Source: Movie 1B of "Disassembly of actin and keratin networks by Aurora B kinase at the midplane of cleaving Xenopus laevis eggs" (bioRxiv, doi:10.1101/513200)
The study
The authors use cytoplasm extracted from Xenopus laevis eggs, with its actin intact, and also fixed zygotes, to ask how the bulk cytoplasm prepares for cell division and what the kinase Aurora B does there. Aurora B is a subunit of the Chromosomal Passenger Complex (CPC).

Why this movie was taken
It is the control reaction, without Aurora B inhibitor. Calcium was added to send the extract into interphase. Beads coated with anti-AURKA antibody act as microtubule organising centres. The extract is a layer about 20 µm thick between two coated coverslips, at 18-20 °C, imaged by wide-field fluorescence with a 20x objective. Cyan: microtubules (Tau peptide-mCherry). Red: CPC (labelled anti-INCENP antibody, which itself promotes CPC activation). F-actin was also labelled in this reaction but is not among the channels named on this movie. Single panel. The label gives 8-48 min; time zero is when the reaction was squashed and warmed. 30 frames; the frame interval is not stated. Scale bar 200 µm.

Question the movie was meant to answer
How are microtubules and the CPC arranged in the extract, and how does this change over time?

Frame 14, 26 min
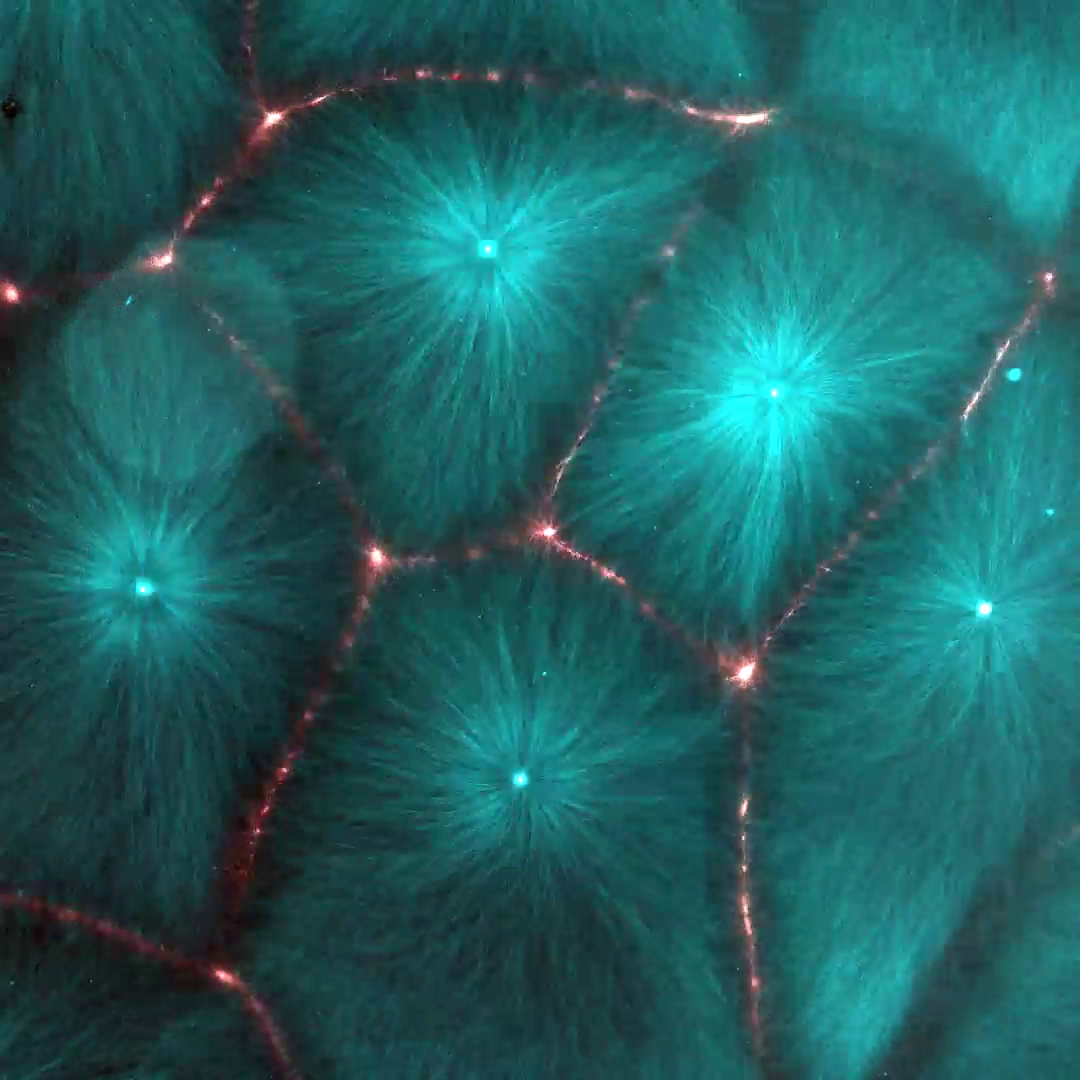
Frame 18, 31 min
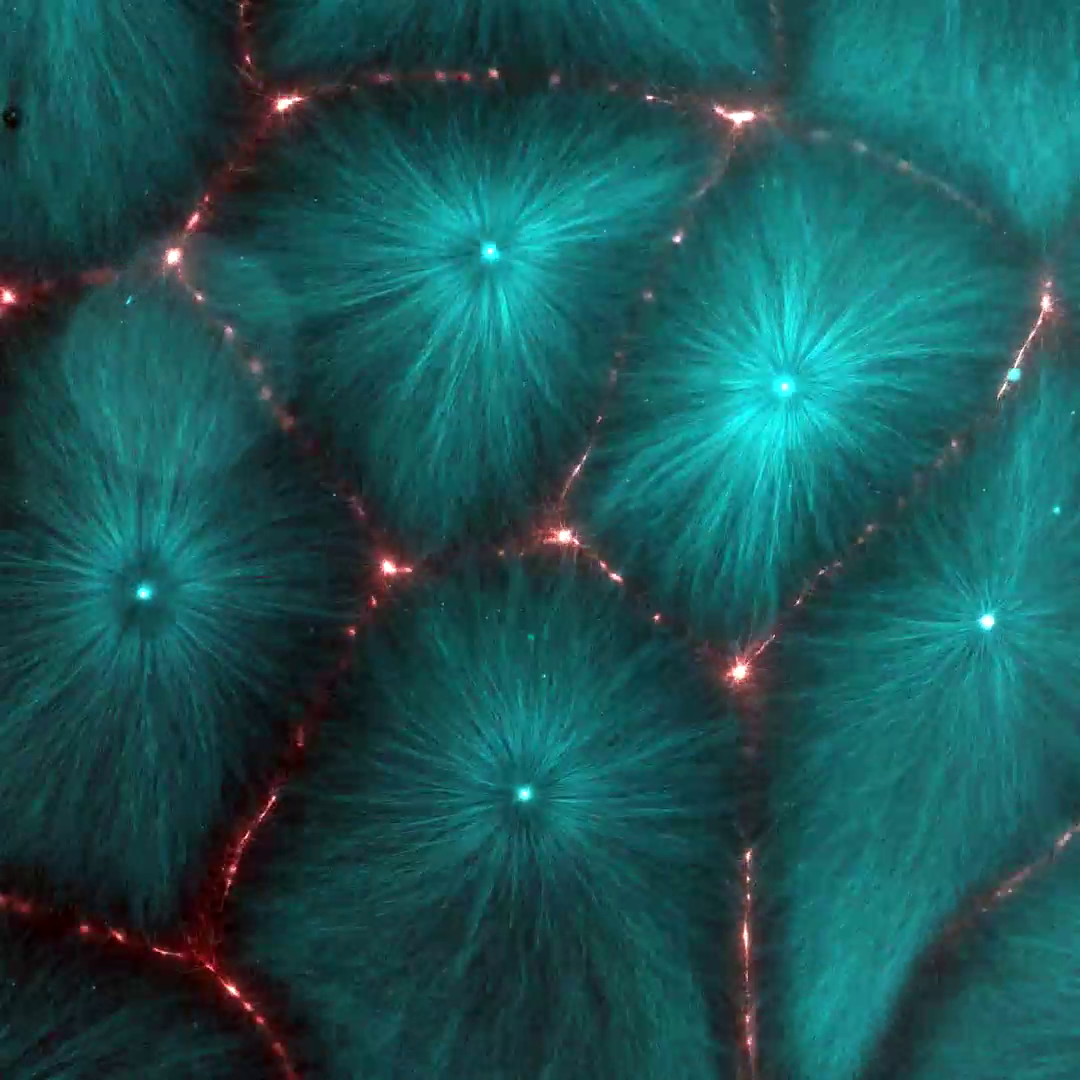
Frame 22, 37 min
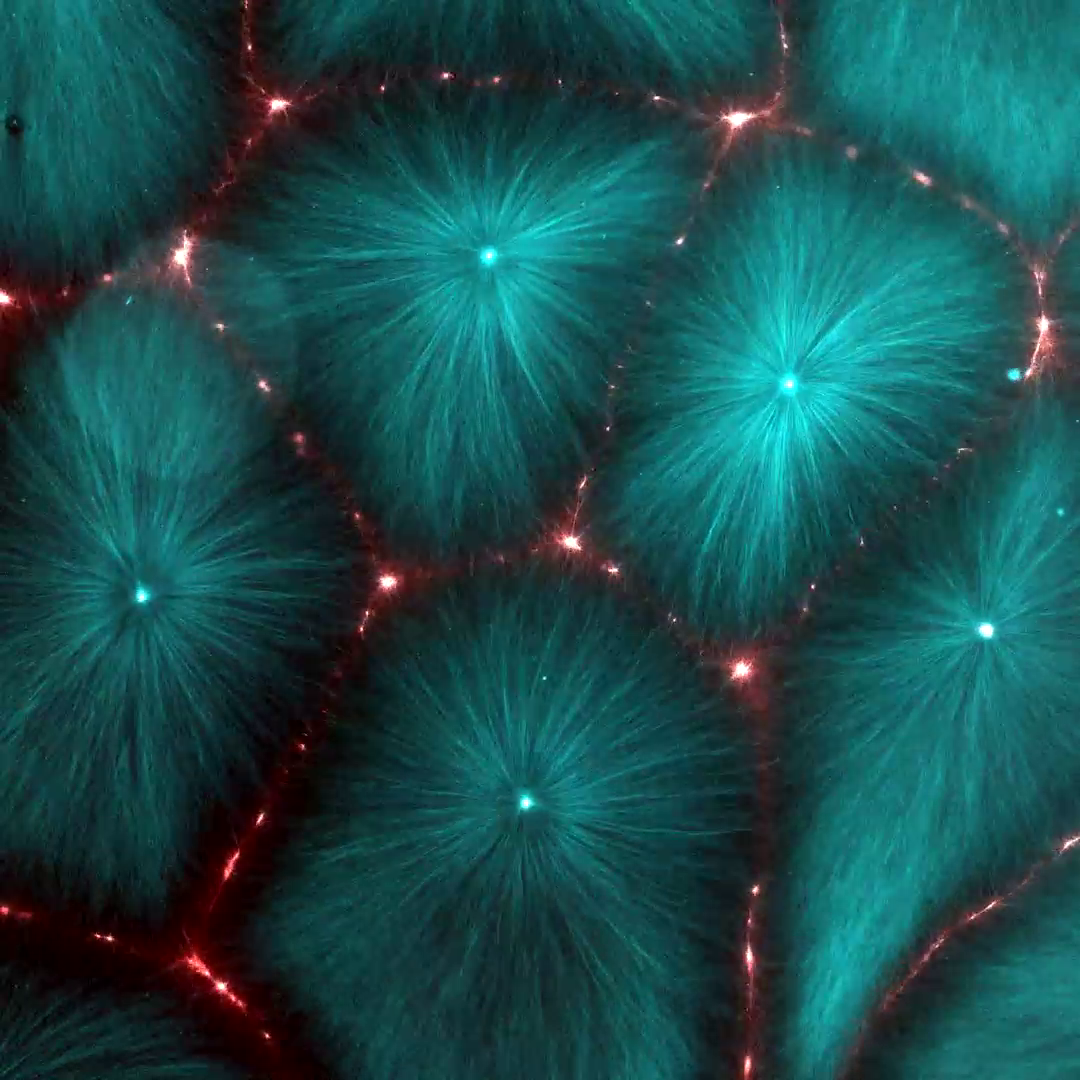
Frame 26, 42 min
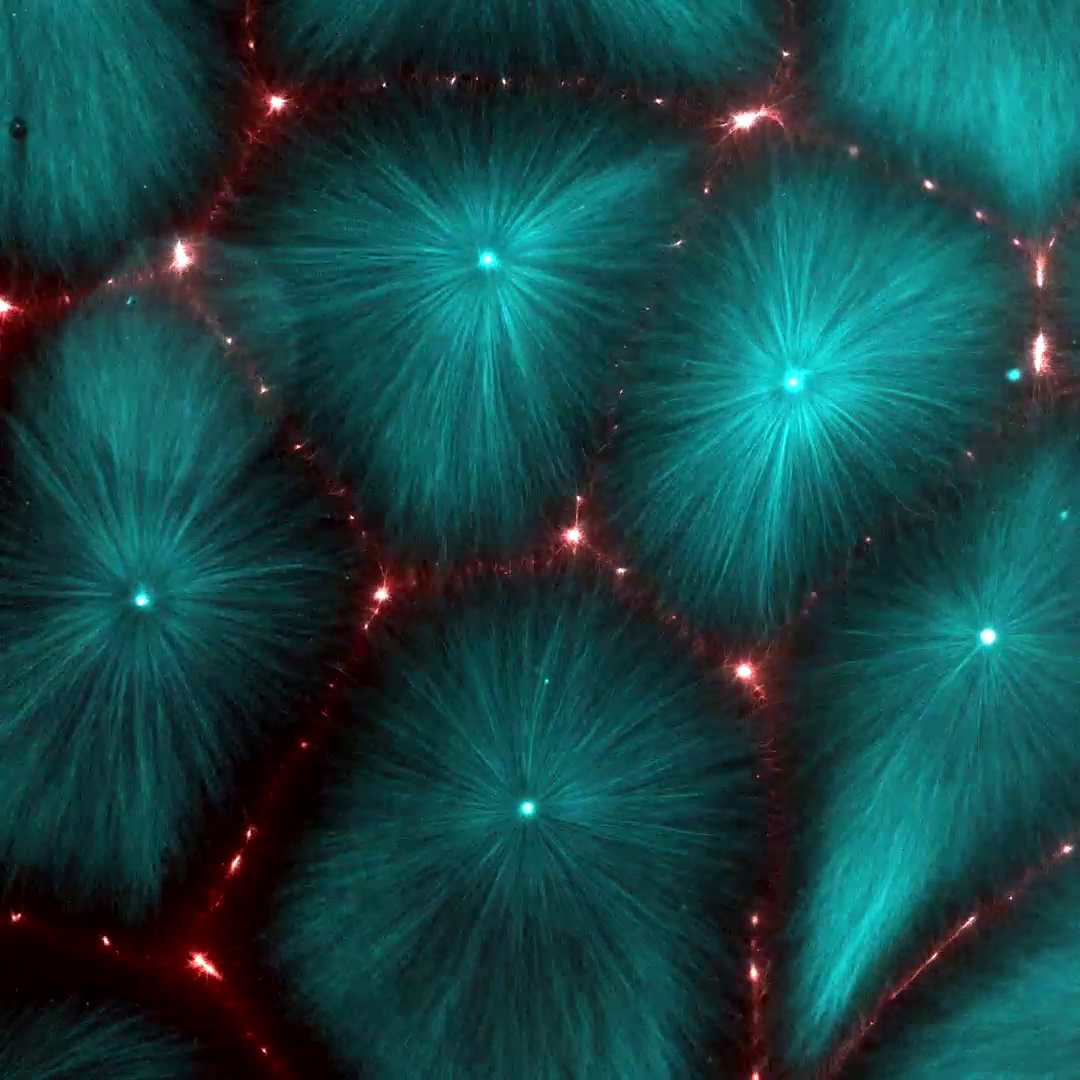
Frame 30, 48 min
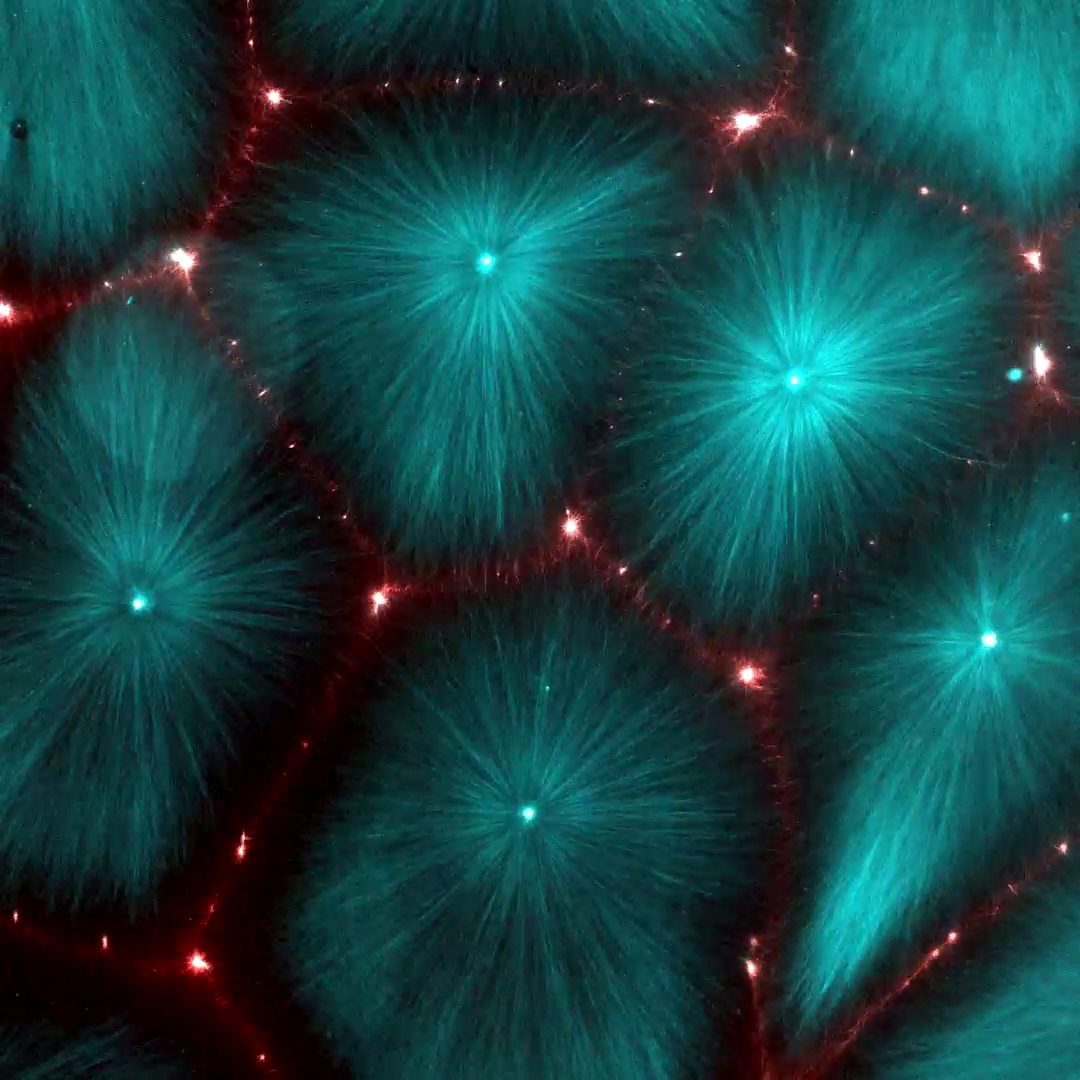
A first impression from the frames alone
A second generation of fine transverse CPC streaks refills boundaries whose first line had already coarsened away. Frames: the first continuous lines break up between about 23 and 34 min, leaving foci and a nearly bare gap below the junction. From about 38 min, and clearly at 44-48 min, a comb of fine streaks perpendicular to the boundary appears in the gap and along the upper-lower strip, over a broader zone than the first line. Inference: recruitment may come in cycles. Compact nodes would first collect the bundles, then new antiparallel bundles would form and load CPC across the widened corridor. Alternatively, persistent dim bundles become visible as microtubule signal falls or display contrast changes.

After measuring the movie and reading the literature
Some emptied aster boundaries partly refill
In one field, after the first bright line of the division-signalling complex between microtubule asters pulled itself into clumps, three of seven boundaries measured slowly gained a dimmer band again, with fine cross-wise streaks in the two looked at closely, while two kept emptying.

The decisive tests could not be run: photobleaching, plus-end tracking in an emptied boundary, raw data and a second field. Whether new bundles form is therefore untested. What follows is one field, in compressed video.

When two asters meet in egg extract, the CPC gathers on bundles that bridge them. The reader proposed that after this first line coarsens away, a second generation of cross-wise streaks refills the boundary.

The loss is real. Below the lower-right junction the bright line's upper end travels ~143 um. Beside the junction, excess CPC falls from 1583 to 440 and returns to ~1000, in a band about twice as wide that shifts sideways with the corridor. Movie 1A, the same field encoded with actin instead of microtubules, gives the same rise, so microtubule leak is not the cause.

Refilling is not general. Three of seven boundaries gain excess after their minimum; two end dim and two keep emptying. Within the gap, two of four sub-segments rise. Opposite trends in the same frames argue against global display scaling for the gap, but in the upper-lower strip mean intensity is flat, so its gain is only relative to a falling background.

The comb is visible late, and the upper-lower streaks are clearly cross-wise at frame 30. In the gap the measurement is weaker: streak texture rises in both encodings, yet in 1B the aster flank is usually as textured, in 1A the excess is modest, and streak counts do not exceed the flanks. Nor is a comb special to a second generation. The first lines here began that way, as did those in 1C, 3B and 3C; in 3C one widens without prior loss. With Aurora B inhibited, no line forms.

I favour continued recruitment: bundles coalesce into nodes, the asters still face each other, and fresh overlaps load CPC. Old dim bundles exposed or stretched by the widening corridor remain a serious rival, and spread from the node is possible since gain is greatest beside it. Cycles are unsupported.

In the figures showing these reactions (1 and 2) and the passages read, the paper does not report refilling. Figure 1A's 48 min panel matches frame ~20-21 by eye, suggesting ~2 min per frame and an end near 66 min, so the panels stop before the comb is clear. The nearest paper opened, PMC7759381, describes the same zones and microtubule turnover but not, in the passages read, refilling; the likely closest earlier papers were not readable here.

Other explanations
(a) Old dim bundles exposed or drawn out as the bright line leaves and the corridor widens: ~25%. For: y 820-900 has a dim band at once that never rises; upper-lower mean intensity is flat. Against: gap excess doubles at y 740-780 and rises ~1.6-1.8x at y 780-820. (b) CPC or bundles spreading out of the node with no new loading: ~13%; gain is largest beside the node, but no track leaving it was resolved. (c) Display scaling or falling microtubule signal: ~2% for the gap band (boundaries change in opposite directions in the same frames; 1A has no microtubule channel), but a falling background does account for much of the upper-lower contrast. (d) Video compression: limits the fine comb and could exaggerate its onset; cannot make the low-resolution band. (e) Focus or tilt: ~5%; nodes and beads stay compact but no z data.

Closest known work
Nearest opened: PMC7759381 (passages), same extract system: CPC-positive zones between asters, continuous microtubule growth and turnover, flow supplying components for growth at the midplane. Left as new: local loss and partial regain of CPC at 3 of 7 boundaries in one field. PMC13640693 (opened at passages): midplane CPC and Aurora B fluidization; no refilling found. Abstract only: PMC12516129 (acentrosomal asters recruiting cytokinesis signals), PMC6616649 (PRC1/KIF4A bundle self-organization), PMC8500333 (central spindle compaction, like the coarsening half). Field 2015, Nguyen 2014 and Mitchison and Field 2017 are likely closest but were not found in the searches and not read.

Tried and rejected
Display scaling as cause of the gap band: rejected. Microtubule leak as cause of the band: rejected by 1A. Gap peak counts: rejected, contaminated by the retracting tip. Tip-free streak rms with flanks: kept but inconclusive for 1B, modest for 1A. 'Top' segment in a check: discarded, strip missed the curved line. Tip positions at frames 9-10 and 1A frame 15: discarded, node or gap crossed threshold. 1A excess of 144 at y 780-820, frame 18: an outlier, not used as the minimum. Low-aster bead position at frame 10: mistracked.

